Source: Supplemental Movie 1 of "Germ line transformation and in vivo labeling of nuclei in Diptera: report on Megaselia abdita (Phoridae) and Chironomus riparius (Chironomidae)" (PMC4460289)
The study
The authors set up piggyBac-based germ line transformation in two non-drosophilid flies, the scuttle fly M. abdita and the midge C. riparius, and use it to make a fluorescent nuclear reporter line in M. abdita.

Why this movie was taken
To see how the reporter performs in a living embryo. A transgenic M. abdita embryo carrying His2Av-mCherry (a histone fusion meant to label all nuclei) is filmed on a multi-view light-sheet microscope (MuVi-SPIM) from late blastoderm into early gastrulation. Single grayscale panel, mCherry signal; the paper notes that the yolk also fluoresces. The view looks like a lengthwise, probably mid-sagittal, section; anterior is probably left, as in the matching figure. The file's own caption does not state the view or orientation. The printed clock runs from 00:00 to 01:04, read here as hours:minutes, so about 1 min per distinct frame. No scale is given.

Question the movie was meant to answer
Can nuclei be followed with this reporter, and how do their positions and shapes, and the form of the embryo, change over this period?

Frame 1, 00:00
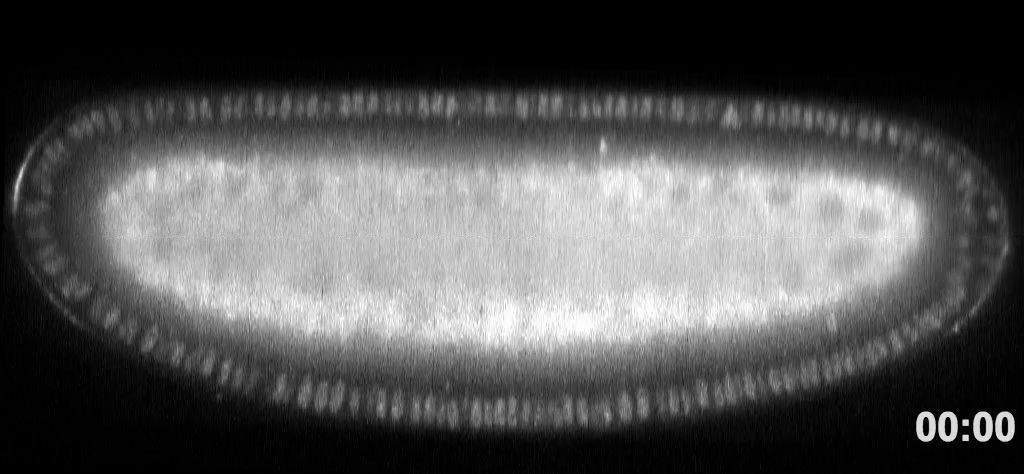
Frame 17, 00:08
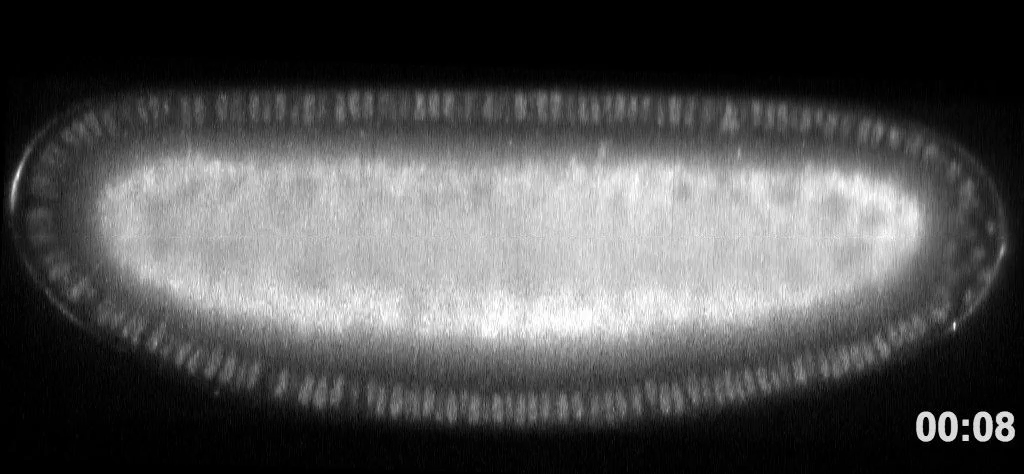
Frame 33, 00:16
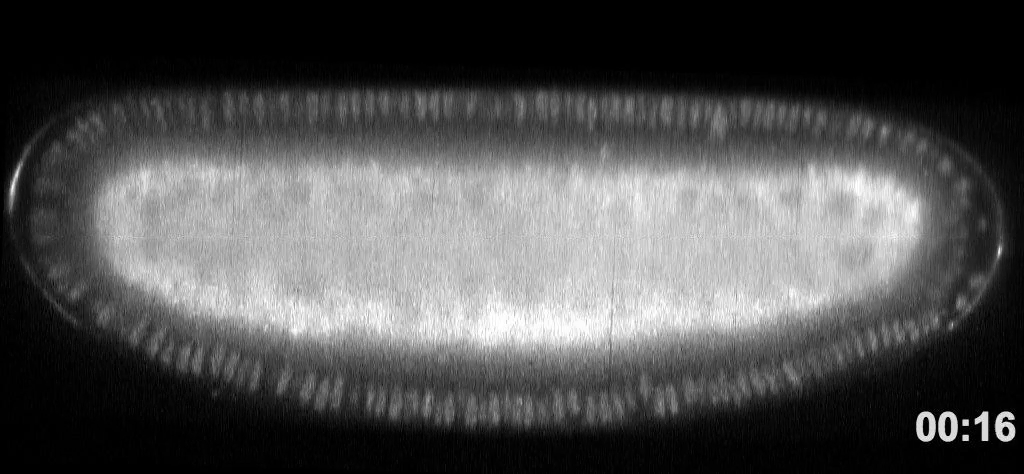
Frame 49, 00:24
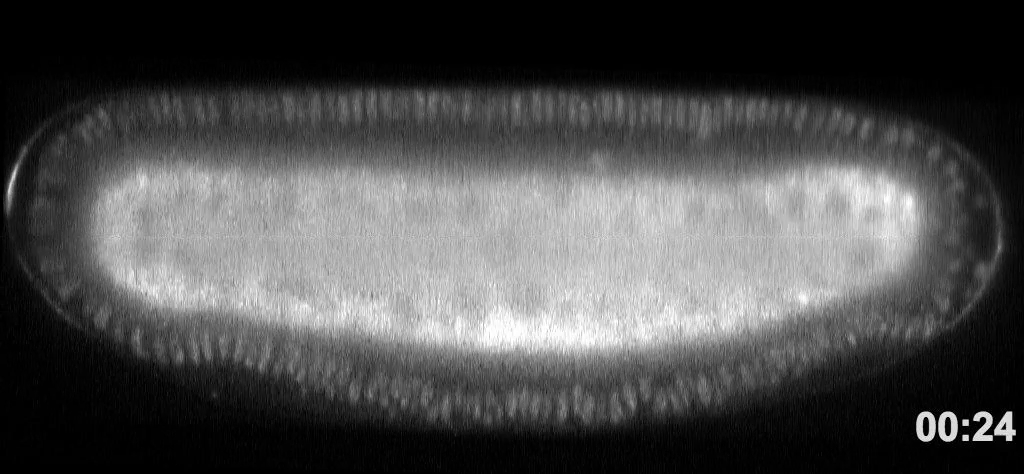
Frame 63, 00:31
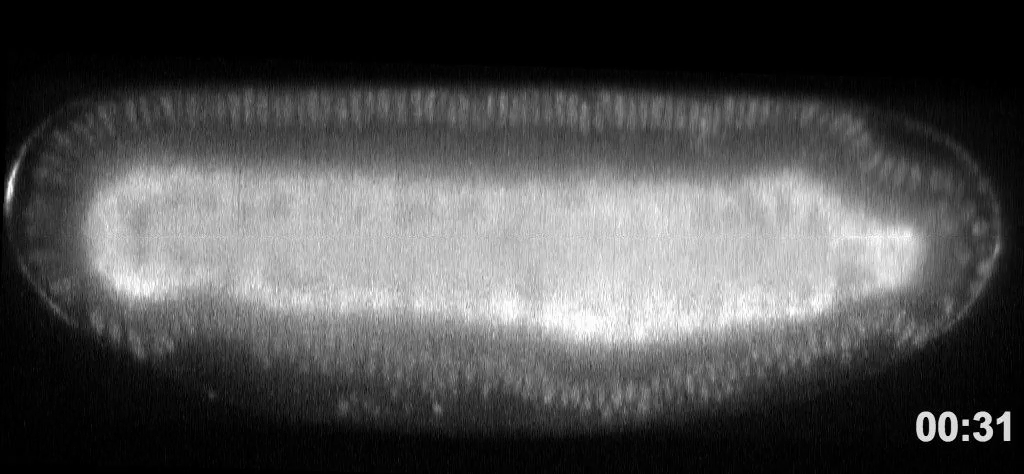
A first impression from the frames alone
The dorsal landmark cluster leaves the nuclear row, sinks basally and ends above a peak in the yolk. The notes use this cluster only as a tracking mark, but it changes in its own right. At 00:00 it is a splayed wedge within the dorsal row. By about 00:24–00:35 it is a narrow streak extending below its neighbours, and at 00:46–00:51 the streak lies over a small upward peak in the yolk shoulder. Most neighbouring dorsal nuclei stay columnar and level through 00:35. The wedge and streak are seen; that they are the same cells is probable. Guesses: one or a few cells that divided or packed abnormally and are being extruded basally, or cells anchored to the yolk surface that pull it up. It could also seed a fold, or be passively sheared ahead of the pocket.

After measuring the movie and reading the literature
Sinking back nuclei lie where a fold forms
In one living scuttle-fly embryo, one odd wedge of nuclei on the back sinks further than the 32 neighbours that could be followed in its row, and a streak at the same position and depth later lies under the cleft of a known dorsal fold; whether the wedge helps make the fold is untested.

What cannot be tested here comes first. There is one embryo, one section and no second movie, so nothing shows that these nuclei cause a fold, and the section plane changes at frame 81, before the end of the story.

Late in the blastoderm the back of this scuttle-fly embryo is a level row of columnar nuclei. One spot, about 70% of the way back, is a splayed, bright wedge. Following every nucleus I could in the row from frame 1 to 49 (33 of 43), the wedge sinks 13 px, about 7 µm, while the others move a median 0.9 px; 0 of 32 sink as far and 0 of 32 end as deep. Starting at frame 13, 1 of 34 sinks as far. The top of the nuclear signal drops too, so this is displacement and not only elongation. A kymograph shows one continuous deep track within the plane.

Several measurements trim the claim. At frame 1, 2 of 32 others are as deep. Up to frame 37, 5 of 36 sink as far. From 63 to 79 the depth is flat. In 4 of 4 images of another plane the column lacks the strong deep signal, so the object is narrow from side to side. The late streak is joined to the wedge only by matching position and depth over the jump at 81.

The yolk peak below is not made by these cells. It is the crest of yolk ahead of the advancing posterior pocket, and closes on the streak from 42 to 6 px.

The streak itself most likely belongs to a fold the paper already reports. A surface gap lies above it in 10 of 10 distinct images from frame 79 to 97, a cleft follows, and the rightmost dorsal-fold asterisk of Fig. 3d falls at x~583, against 577-588 for the streak. Tissue tracked back from that asterisk arrives at 737 in frame 1; the wedge is at 730, with an accuracy of about one nucleus. Fig. 3a shows the wedge without comment.

Is it a forerunner? In Drosophila, dorsal-fold initiating cells change before the end of cellularization (PMC8675927), so this would be a new case of a known kind. But 1 of 36 nuclei would match this fold by chance and 5 of 36 any of the three, the wedge is abnormal in shape, and another deep nucleus near x 540 was not linked to a fold. A coincidental packing defect is at least as likely. The original 3D recording, or more embryos, would decide.

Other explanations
1. Packing or division defect that happens to lie where the fold forms (about 50%). For: splayed bright shape; absent in 4 of 4 alternate-plane images; another deep nucleus in that plane (x~540, 4 of 4 images) not linked to a fold; chance 5 of 36 for any fold. Against: progressive sinking and position.
2. Early fold-initiating cell or cells (about 35%). For: basal movement before the surface gap; a second deep nucleus (x 582-588 at frames 37-71) lies roughly, within one to two nuclei, near the back-track of the middle fold. Against: the anterior fold shows no match; only one of two planes; sinking stops by about 00:31, before the cleft.
3. Basal extrusion (about 10%). No detached nucleus seen.
4. Yolk anchoring that pulls yolk up (under 5%). The crest arises behind the streak and catches up, 6 of 6 frames.
5. Another group entering the plane. Excluded for frames 1-49 and 63-79 (tracks); possible at 81.
6. Passive shear by the pocket. Cannot explain sinking before about 00:24; may act later.
7. Imaging artefact. Unlikely: neighbours in the same images stay level.

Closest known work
Nearest opened: PMC8675927 (part read). Drosophila dorsal folds begin in specific initiating cells (lower Par-1 before the end of cellularization, basal junction shift, cell shortening; 2-3 cells at the posterior fold measured). Same: cells at the fold site change before folding. Differs: Drosophila, junctions and cell height, not nuclei. New here, if it holds: one focal, basally displaced nuclear wedge at the M. abdita posterior fold site, in one embryo.
PMC4460289 (source, opened): same embryo; folds reported, wedge not.
PMC3883658 (passages read): M. abdita dorsal folds inconspicuous, posterior transverse furrow clear in DAPI.
PMC12527943 (passages read): cephalic furrow in M. abdita; dorsal folds only as a suggestion for Drosophila.
PMC12527948 (passages read): ectopic folds in Drosophila cephalic furrow mutants.
PMC6231767, PMC9574642 (passages read): later serosa-yolk coupling in M. abdita.
PMC3597240 (Wang 2012): could not be opened.

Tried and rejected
Yolk anchoring: crest converges from behind. Elongation only: top of nuclear signal moves down. Early uniqueness by centroid: failed, 2 of 32 start as deep. Sinking through to the cleft: failed, flat from 63 to 79. All three folds foreshadowed by deep nuclei: anterior fold no match, middle only rough. Automatic tracking across 79-81: low correlation; positions read from crops. First centroid measurement: neighbours undefined or noisy, replaced (a check by 28 and 35).

